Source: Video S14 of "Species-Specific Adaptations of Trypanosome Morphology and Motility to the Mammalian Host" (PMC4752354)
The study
The authors use high-speed microscopy to compare how four livestock-infecting African trypanosomes (Trypanosoma vivax, T. brucei, T. evansi and T. congolense) swim, in blood, in media of different viscosity and among micropillars. These are single-celled parasites with one flagellum attached along the cell body.

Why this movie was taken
It is one of a set used to follow single cells one flagellar beat at a time. It shows T. congolense strain KETRI 3827 in a fresh, undiluted wet film of mouse blood, so red blood cells surround the parasite. Single panel, greyscale transmitted light, no fluorescent marker. The white lines are added by the authors: each marks the position of the posterior end of the cell at the start of a flagellar beat. Recorded at 500 frames per second (2 ms per recorded frame); no clock is printed, and the playback rate and total real duration are not stated in the caption. Scale bar 10 µm.

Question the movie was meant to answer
How does this cell move from one flagellar beat to the next, and how do its speed, direction and beat frequency behave over time among the blood cells?

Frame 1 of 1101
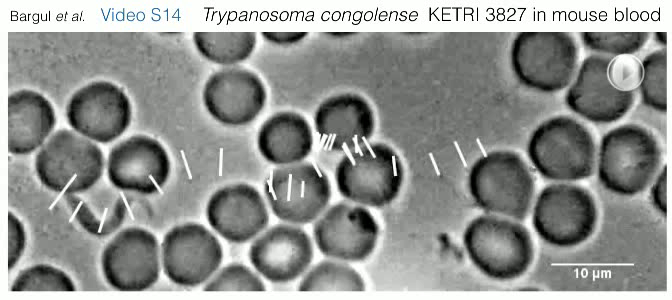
The system is a single *Trypanosoma congolense* cell swimming through plasma between mouse red blood cells. In African trypanosomes generally, dynein motors bend the axoneme of one flagellum, which is attached along the body, so each wave also deforms the cell. Waves running from the anterior flagellar tip toward the base pull the parasite forward, tip first, with the posterior end trailing; waves in the opposite direction can reorient it or drive it backward. The red cells are both obstacles and surfaces to push against, and *T. congolense* is known to adhere to them. The experiment asks how far each beat carries the cell, and whether its speed, direction and beat rate hold steady in this crowd.

At this moment the parasite is probably the slender, curved body tucked under the red cell cluster at the left end of the marked path, though one still cannot show its polarity or beating. The posterior marks for the whole run are already drawn. They span about 50 µm and are spaced up to roughly 4–5 µm apart in open plasma but 1 µm or less between touching red cells. Advance per beat therefore varies greatly, perhaps because of confinement, adhesion or changes in the wave; spacing alone gives neither speed nor beat frequency.

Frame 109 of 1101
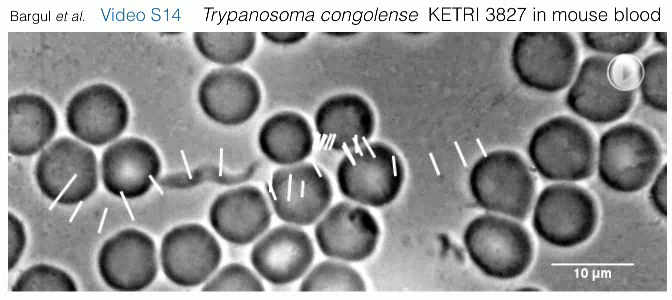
The parasite is swimming steadily forward, flagellar tip first, which confirms the earlier guess about which cell it is. The thin anterior end leads around the lower side of a red cell, and the thicker posterior trails from the first mark to the fifth. That is four beats carrying it about 14 µm, with steps of roughly 3–4 µm, the largest as it leaves the red cell. Tip-to-base waves drive this: once the body is clear of the red cell, a new bend forms near the tip about every 23 movie frames and runs back along the body. The first eight or so frames are still, so if each movie frame is one 2 ms recording, the rate is near 20 beats and 70 µm per second.

The beating body also loads its neighbour: the red cell is dented beside the parasite, then rounds up as it passes, showing an elastic membrane. Any adhesion here is too weak or brief to stop it. The body straightens from a deep bend into shallow waves, and its tip now nears the central red cell cluster, where the marks crowd.

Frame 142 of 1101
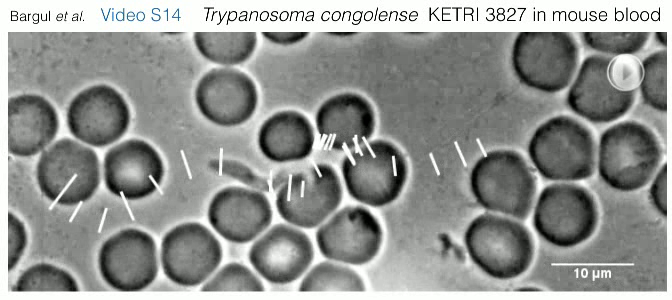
The parasite is wedging its front end into the red cell cluster without slowing down. Its posterior moves from the fifth mark to just short of the seventh, about 6 µm in nearly two beats, which is slightly faster than its earlier average. At 2 ms per movie frame, that would be about 90 µm and 25 beats per second.

The flagellar tip first bends toward the upper red cell, then swings down toward the gap between two lower cells. This makes a steep bend that shifts backward along the body as the cell advances, direct support for a tip-to-base wave. The bend hardly moves relative to the red cells, so the body seems to slip through it with little loss, probably bracing against its neighbours.

The anterior then arches against the central red cell, denting its edge and pushing it aside by about 1 µm, while the red cell below flattens. So contact alone does not shorten the steps; the crowded marks still lie ahead.

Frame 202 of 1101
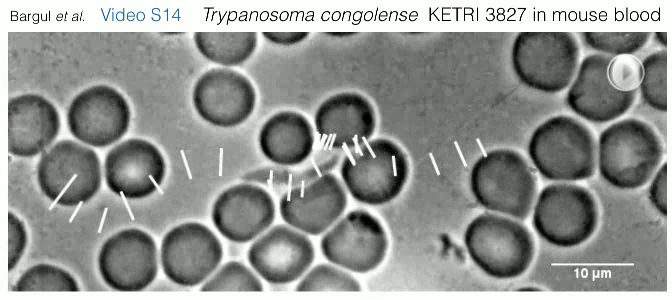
The parasite is still advancing, but it slows sharply as it turns into the upper gap of the red cell cluster. Its posterior moves about 4 µm. At 2 ms per movie frame that is roughly 35 µm per second, less than half its previous speed, and most of the slowing comes after the posterior passes the seventh mark.

The body swings from pointing down into the cluster to pointing up, its steep bend opening into one long, shallow arc, with the anterior end entering the space beside the far red cell. Squeezed between red cells, the flagellum probably cannot build large bends, so each wave gives less thrust. Weak adhesion or a pause in wave initiation could also contribute.

The posterior has not reached the next mark after some 50 frames, so the beat itself seems to have lengthened. The red cell below flattens along the parasite's flank and shifts by about 1 µm, so the cell is still pushing its way through.

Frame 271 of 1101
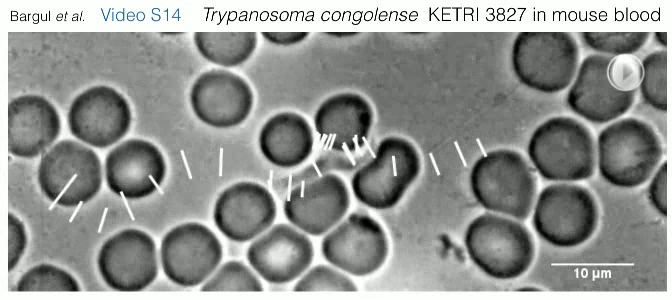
The parasite is now driving its anterior end against the far red cell, and this contact is absorbing much of its propulsion. The cell is first flattened, then deeply notched into a kidney shape, and is pushed aside by about 1–1.5 µm. Its membrane skeleton lets it fold without visible rupture, so it yields as a soft barrier. The flagellar tip is probably working into the gap with the upper red cell, though the overlap hides it.

The posterior advances roughly 4–5 µm, more slowly once the notch deepens, and passes the eighth mark about midway. The seventh-to-eighth step is therefore about 6 µm, the longest of the run, but takes some 90 frames: about 5–6 beats per second at 2 ms per frame. This revises my earlier emphasis on weaker thrust per wave: the slowdown here comes from a longer beat, not a shorter step. Mechanical load probably delays the wave, though a pause in initiation remains possible. Continued progress argues against firm adhesion.

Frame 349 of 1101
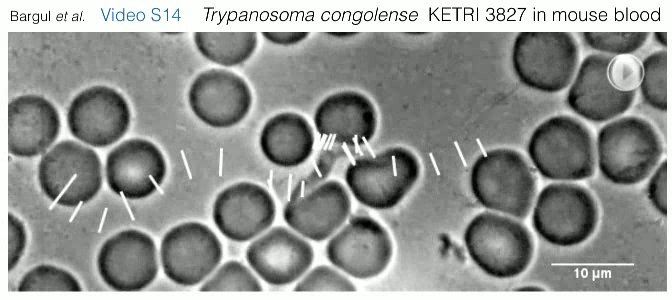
The parasite has almost stalled: its flagellum keeps working, but most of the movement goes into bending its body and the red cells rather than into advance. The posterior gains only about 1–2 µm, from just past the crossed eighth and ninth marks to the tenth. At 2 ms per movie frame that is roughly 10 µm per second. No clear new beat can be counted, so the beat is slow or hidden.

The thin flagellar tip emerges beyond the gap between the upper and far red cells for about 50 movie frames, supporting the guess that it was threading through, then is no longer visible by the end. It probably swung out of view or was drawn back. Meanwhile the body changes from a shallow arc to a steeper bend, suggesting that a wave is still moving through it.

The far red cell stays folded, but its notch shifts to its upper edge as it rolls around the parasite. The lower cell is newly dented beside the posterior. Confinement probably dominates, but this near-stall weakens my earlier argument against adhesion.

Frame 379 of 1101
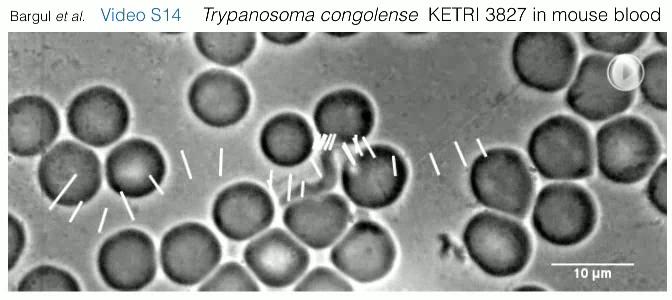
The parasite remains nearly stalled, but its beat is shifting the load from its anterior end to its mid-body. The far red cell springs from a folded kidney shape to nearly round and moves back toward the parasite by about 1 µm, mostly in the first half of the interval. The anterior end has therefore stopped pushing hard against it. A small pale spot persists at that cell's near edge, probably a remaining dimple or the overlapping flagellum; the tip itself is not visible.

Meanwhile, the body tightens into a steep S, with its corner pressing into the top of the lower red cell. That cell is pushed away slightly and, by the end, locally dented. This fits a bend growing or moving backward from the anterior, although the hidden tip leaves its origin uncertain.

The posterior gains less than about 1 µm, so the flagellum is still bending the body without much net thrust. The ready release of the far red cell argues against firm adhesion there, but not against attachment elsewhere.

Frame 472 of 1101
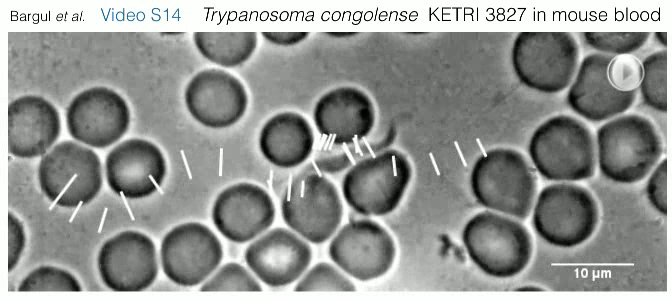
The parasite breaks out of its near-stall by straightening its body and sending its anterior end through the gap between the upper and far red cells. First the S-bend deepens, driving a rounded notch into the lower red cell while the posterior slips back by about 2 µm, returning to the crossed eighth and ninth marks. As it retreats, its deep corner stays almost fixed against the red cells and a new bend appears near the posterior. This fits base-to-tip waves pushing it backward, although the hidden anterior leaves that uncertain.

The bend then opens within about 16 movie frames. The anterior swings from beneath the upper cell toward the gap, the far cell flattens and shifts by about 1 µm, and the lower cell rebounds into an upright oval. The posterior surges about 4–5 µm in the last 30 or so frames, roughly 70 µm per second at 2 ms per frame, and the thin tip emerges, curled around the upper cell.

This rapid recovery favours misdirected or reversed thrust in a tight space over firm adhesion, though a brief attachment letting go remains possible. Elastic recoil of the body and red cells probably adds to renewed flagellar thrust.

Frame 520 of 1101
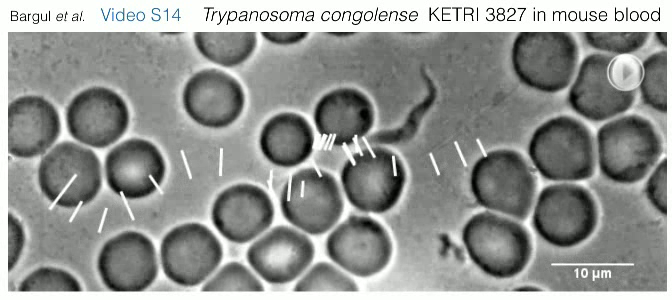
The parasite slides most of its body out of the red cell gap, then stops advancing although its flagellum is still beating in the forward direction. Its faint posterior moves about 6 µm, mostly within the first 30 or so movie frames, or roughly 90 µm per second at 2 ms per frame. It then stays near the exit, beside the upper red cell.

Along the freed body, bends form near the tip, alternate in direction and run back toward the posterior, repeating about every 24 frames. These are tip-to-base waves at about 20 per second, the rate of free swimming. Meanwhile the anterior swings through about a quarter turn, away from the marks still ahead, so the last beat goes into reorientation rather than advance.

The far red cell relaxes from a triangle to nearly round and moves back by about 0.5–1 µm, and the lower cell also rounds up. Their recoil may have helped squeeze the body out. This late pause, with the front unobstructed, means confinement cannot explain all slow phases; the posterior may be briefly held between the cells or weakly attached.

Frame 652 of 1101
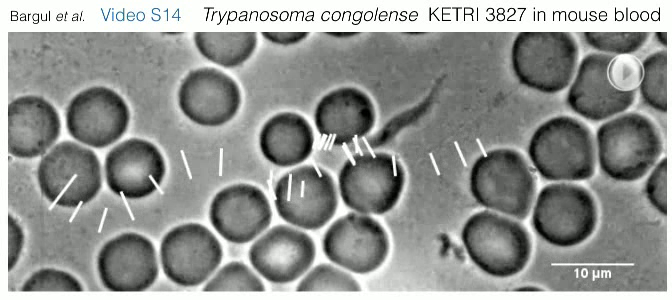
The parasite reverses its flagellar beat. For about 30 movie frames its shape freezes in a shallow S, with the posterior still at the gap exit; bending then restarts in the opposite direction. From about frame 555 each bend forms toward the posterior, runs out along the body and disappears at the tip, so these are base-to-tip waves. The mid-body bend moves outward to become a hook at the tip, then a bend of opposite curvature follows it, and the body ends almost straight.

Reversed waves should push the cell posterior end first. The posterior does creep back into the gap by roughly 2 µm, and less body protrudes into plasma. The retreat is slow, perhaps because the neighbouring red cells brace the rear. Neither is visibly dragged, and the far cell is only slightly flattened for a time, so the forces on them are small.

Reversal explains the lack of headway without needing the posterior to be held, so my case for attachment weakens. In *T. brucei* a few reverse beats interrupt forward swimming and redirect the cell, and they also occur with no obstacle present (PMC3499580). The free front here argues against a blocked tip as the immediate trigger.

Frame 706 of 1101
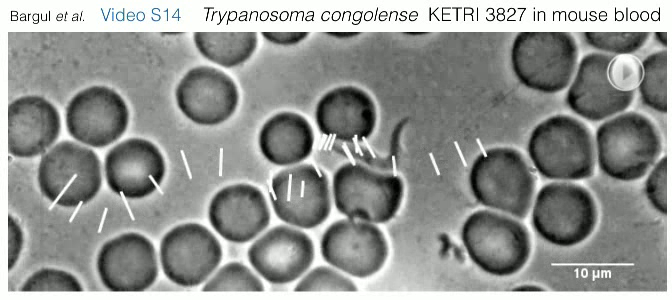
The parasite is backing up: base-to-tip waves now drive its rear half back into the gap it had just left. A bend near the gap exit runs outward along the body, becomes a hook at the tip, and runs off the end as a second, near-right-angle bend forms behind it at the exit. The posterior slips back by roughly 3 µm, nearly all within about 35 movie frames, or around 40 µm per second at 2 ms per frame. About 5 µm of body now lies between the upper and far red cells.

The matching bend ran off the tip about 90 frames earlier, giving a reversed rate of only 5–6 beats per second. In *T. brucei* reversed beats are also slower and more hook-shaped than forward ones, about 13 against 18 per second (PMC3499580).

The rear half presses the top of the far red cell first flat, then concave, and drives it about 1 µm against the cell below, which indents its underside. The posterior slides easily, so nothing holds it firmly, although a sliding or brief attachment remains possible.

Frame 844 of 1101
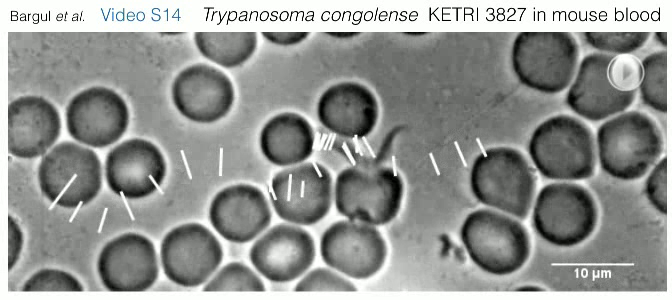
The parasite keeps beating in reverse without going anywhere: base-to-tip bends follow one another out along the body, while the faint rear half stays in the gap, at most about 1 µm farther back. The bend at the gap exit moves outward and runs off the tip, letting the far red cell round up. An opposite arch follows it from beside the upper cell, hooks over at the tip and disappears in turn. A third bend forms in the gap behind it and pushes a deep notch into the top of the far cell.

The first bend closes from about 6 µm to 2 µm behind the tip in some 60 movie frames, too orderly for passive recoil alone. Arches of the same direction leave the tip about 120 frames apart, or about 4 per second at 2 ms per frame, even slower than the first reversed beats.

The posterior is probably wedged against the cells behind it, so thrust goes into folding the far red cell, which is squeezed against its lower neighbour. Weak attachment could contribute. Because the cell backs up and then waits, the crowded marks need not follow one another in path order, and several probably record reversed beats.

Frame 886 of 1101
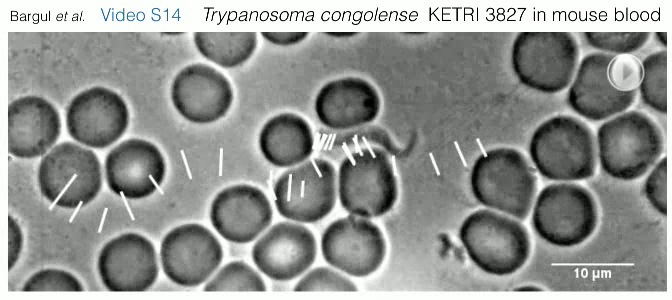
The parasite transfers its load from the far red cell to the upper one as another reversed wave travels along it, gaining little net ground. Its deep bend lifts out of the far cell's notch, and the body behind it arches against the upper cell. By the end the body is a smooth S, with its tip about 1.5 µm farther into plasma. The faint rear shows no clear advance.

The far cell springs from a notched shape into a tall oval, fastest midway, while the upper cell flattens and is pushed away by roughly 1 µm. This elastic release probably helps throw the body upward.

The bend that filled the notch shifts about 4 µm outward and closes on the tip, from about 6 µm behind it to about 3 µm. With an opposite arch growing behind it, this is the same base-to-tip sequence as in the preceding beats; recoil may speed it but need not cause it. No clear backslip accompanies it, perhaps because the neighbouring cells brace the body.

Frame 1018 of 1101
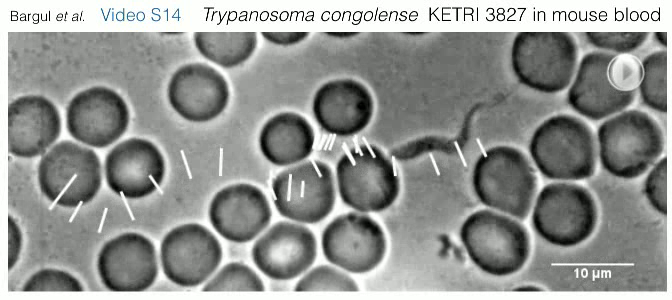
The parasite switches its flagellum back to forward beating, escapes the red cell gap and resumes directed swimming. First its front folds into a hoop, with the tip hooked down toward the far red cell, whose top is flattened into a corner. The bend near the tip disappears as the hoop forms, as the last base-to-tip wave runs off the end. For about 40 movie frames the hoop then only tightens and draws back by about 1 µm, a pause in beating before the direction changes.

The tip then pokes past the corner of the far cell, and new bends form near it and run back along the body. In the last 44 or so frames the body slides out by about 7 µm, or roughly 80 µm per second at 2 ms per frame, on tip-to-base waves about 20 frames apart. The far cell is dented again as the body uncurls, then rounds up.

The posterior is now clear of the gap, level with the mark just outside it, with three wider-spaced marks ahead. Neither neighbour is towed along, so firm adhesion is unlikely. The cell leaves when the wave direction flips, so reversed beating between the red cells best explains the long delay. Whether load triggered either switch isn't shown.

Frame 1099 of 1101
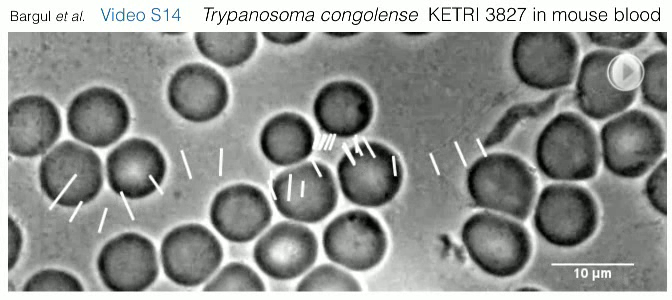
The parasite is swimming persistently forward again, beating quickly across open plasma before wedging its front into the next red cell group. The posterior advances about 11 µm in about 75 movie frames (the last few are still), or roughly 70 µm per second at 2 ms per frame. It passes the last three marks at an average of about 23 frames each, around 20 beats per second, close to the rate before the cluster. The long stall therefore left no lasting defect in the flagellar motor.

Twice, an upward hook near the tip becomes a mid-body bend closer to the posterior while staying almost fixed in the plasma. These are tip-to-base waves with little slip, continuing those that carried the cell out of the gap.

Posterior speed roughly halves in the second half, and the steps shrink from about 5 to 3 µm as the front enters the gap, squeezing the middle red cell into a tall, pointed oval. Here the load mainly seems to shorten the step, although individual beat times are coarse. Nothing indicates firm adhesion.

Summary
*T. congolense* swims by bending the flagellum attached along its body, so each wave deforms the cell and pushes on plasma and neighbouring red cells. Times assume one 2 ms recording per movie frame, about 2.2 s in all.

From 0 to 0.28 s (frames 1–142) the parasite swam tip first at roughly 70–90 µm per second and wedged into a red cell cluster. It then slowed, folding the far red cell by 0.54 s (frame 271), and nearly stalled until about 0.9 s, slipping back about 2 µm. As its body straightened it surged to the gap exit, reaching it at about 1.0 s on tip-to-base waves. There its shape froze for about 0.06 s (frames 521–551). Its flagellum then beat in reverse, base to tip, until about 1.8 s (frame 901), moving the posterior back about 5 µm into the gap. After a second pause, folded into a hoop, tip-to-base waves returned at about 1.95 s. The cell escaped and swam at about 70 µm per second into the next red cell group by 2.2 s. Net displacement was about 50 µm, an average near 23 µm per second. The red cells folded and rebounded without visible rupture.

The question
The movie answers most of this. Advance per beat varies: steps are about 3–5 µm in open plasma (frames 9–109, 1018–1091), while marks crowd to 1 µm or less in the cluster, where the cell also moves backward (frames 379–421, 555–706). The cell keeps one overall heading, interrupted by turning, a stall and a reversal. Beat frequency is about 20–25 per second in forward swimming. It falls to about 5–6 per second as the cell enters the cluster (frames 153–240), and reversed waves repeat at only about 4–6 per second (frames 613–901). Wave direction is clear wherever the front is in plasma. It stays unresolved between frames 271 and 460, where red cells hide the anterior. The trigger for each switch is not shown, and playback timing is assumed.

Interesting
1. The flagellum pauses before each visible change of wave direction, and the first pause comes with the front free. In *T. brucei*, close-meshed obstacles promote sustained reversal, and reversals also occur randomly without obstacles (PMC3499580). I am confident of the reversal, unsure whether contact caused it. Tracing flagellar curvature in micropillar gaps of graded width would test whether tighter gaps make reversal more frequent or slower.

2. Red cells recoil as the parasite escapes (frames 472–520, 961–1018), so stored elastic energy may help eject it. The recoil is clear, its contribution a guess. Stiffening red cells with low-dose glutaraldehyde, or using soft and rigid pillars, would test whether escape slows.

3. The parasite touches several red cells without towing any away, although *T. congolense* is known to adhere to them (PMC5349194). Adhesion may require longer contact or a particular site or state of the flagellum. I am fairly sure firm adhesion is absent, but weak attachment is possible. Optical tweezers could measure detachment force against contact time, with and without sialidase treatment of the red cells.

